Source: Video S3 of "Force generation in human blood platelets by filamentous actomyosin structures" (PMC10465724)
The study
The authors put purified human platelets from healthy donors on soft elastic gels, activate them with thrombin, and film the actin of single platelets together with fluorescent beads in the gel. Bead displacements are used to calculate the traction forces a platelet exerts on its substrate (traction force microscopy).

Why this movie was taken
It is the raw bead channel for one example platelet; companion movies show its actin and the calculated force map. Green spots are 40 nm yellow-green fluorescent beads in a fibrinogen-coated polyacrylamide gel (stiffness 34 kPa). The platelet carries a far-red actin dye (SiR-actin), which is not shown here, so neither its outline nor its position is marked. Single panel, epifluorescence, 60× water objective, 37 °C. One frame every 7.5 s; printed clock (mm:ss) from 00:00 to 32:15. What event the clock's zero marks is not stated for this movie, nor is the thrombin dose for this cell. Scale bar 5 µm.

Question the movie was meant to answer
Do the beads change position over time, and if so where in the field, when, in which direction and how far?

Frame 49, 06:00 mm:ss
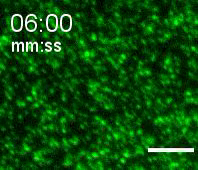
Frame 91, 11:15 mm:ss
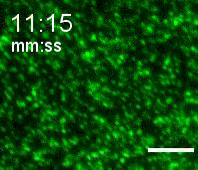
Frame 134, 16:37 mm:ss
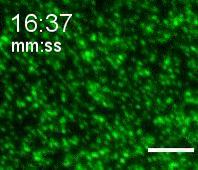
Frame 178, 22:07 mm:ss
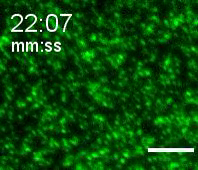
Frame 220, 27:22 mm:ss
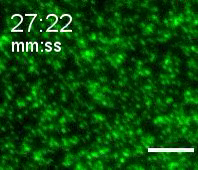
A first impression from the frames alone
One unseen platelet loads the gel at three discrete sites. Earlier note measurements put about 0.4, 0.6 and 0.6-0.7 µm of inward movement at three sites, while the brightest cluster between two of them moves only about 0.1 µm and edge clusters hold. Integrin-actin adhesions concentrated at three corners would explain this better than a uniform ring. Why the cell should settle on three sites is not explained by the background. The third site is the weakest, because its beads blur and lie beside the printed clock.

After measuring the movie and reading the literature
Platelet pulls its gel at three corners
In this movie of one blood platelet, the gel beneath it is dragged inward at three separate spots while the gel between them moves much less, which is the three-cornered pulling pattern the authors themselves report for this same cell.

An activated platelet spreading on an elastic gel tugs on whatever it is attached to, and beads in the gel report that tug. The first reader proposed, without seeing the cell, that one platelet loads the gel at three discrete sites. In this one cell that is right, and the authors already say so. What cannot be tested here is the molecule: this cell was never stained for vinculin or integrin.

I tracked the whole bead field with the clock and scale bar masked. Nothing moves in frames 26-33. Three patches then move toward a common region, by 0.76 µm (left), 0.55 µm (bottom) and 0.41 µm (upper right), while gaps end at 0.02-0.03 µm and edges at about 0.01 µm. Edge tracking error is 0.03-0.07 µm. A synthetic contracting ring added to real frames is recovered in all 12 sectors, whereas the real field has three lobes, so a uniform ring is excluded. All three sites survive four window sizes.

Some measurements cut the other way. Gaps reach 0.08 µm midway. The site beside the clock has the poorest match. It is not the weakest, as the reader thought, but neither is it reliably the largest, as I first wrote: left and bottom tie when sampled more widely. The order in which the corners start also depends on the criterion, apart from a slight upper-right lead.

The actin movie shows one triangular cell, and the authors' force map peaks at its corners, beside my bead sites. The force map comes from these same beads, so only the actin is independent support. That adhesions hold the corners is inferred. In ten fixed cells the authors report hotspots at vinculin-anchored fibre ends, yet a circular cell has nearly even vinculin, and vinculin also lies between fibre ends. Adhesions may therefore exist in the gaps without net pull.

The paper states that force concentrates at three corners of this cell and names Video S3 as its bead data. Figures 1B, 3, 4 and 5 all show this cell. Three is not a rule: five shape classes are shown, and an earlier survey found 65% bipolar and 19% triangular patterns. Nothing biological is left as new.

One practical caution remains. The bead clock trails the force clock by about 3.4 minutes at all three sites, most likely a different file start, so onset times in Video S3 should not be compared directly with Video S2 or Figure 3.

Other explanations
Uniform contracting ring: below 1%. The same tracking recovers a synthetic ring in 12 of 12 sectors, and the real field is three-lobed.
Clock overlay makes the third site: below 1%. All windows touching the clock are excluded and the authors' map peaks there.
Drift or focus: below 2%. Drift about 1 px, three converging directions, edge match 0.95.
More than one cell: below 1%. One cell in the actin movie.
Adhesions all round but pull concentrated at three corners: about 20%, not excluded for this cell, because it was not stained.
Three sites as a rule for platelets: not supported. Fig. 6 shows five shape classes; a fixed-cell survey found 65% bipolar, 19% triangular.

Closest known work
PMC10465724 (source paper, opened): same cell, same three hotspots, same reading, plus forces, and vinculin in ten other cells. Nothing biological is left as new.
PMC5882949 (Lickert 2018, opened in part): actin bundles anchored at vinculin sites in spread platelets on fibrinogen; 65% bipolar, 19% triangular, 13% isotropic. Same geometry class; differs in being fixed, stained cells; no displacement maps in the passages read.
Known only through the source paper, not opened: its reference 32 (earlier platelet force hotspots) and reference 42 (integrins under high tension focused at two to three peripheral spots after 4 min).

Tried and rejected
Continuous ring: rejected with a synthetic-ring control.
Clock artefact: rejected by masking.
Clock-side site is the weakest: rejected (4 of 4 window sizes). Clock-side site is the largest (my own first draft): also withdrawn.
Ordered start of three corners (my own first draft): withdrawn except a weak upper-right lead.
Duplicate frames: none, smallest frame-to-frame difference 5.2 against median 5.9.
Physical delay of beads behind force: rejected as biology. Lag 3.5, 3.4, 3.4 min at 3 of 3 sites, fit error falling from 13-18% to 2-3% of maximum; force is computed from the beads, so a different file start is the likely cause (inferred).

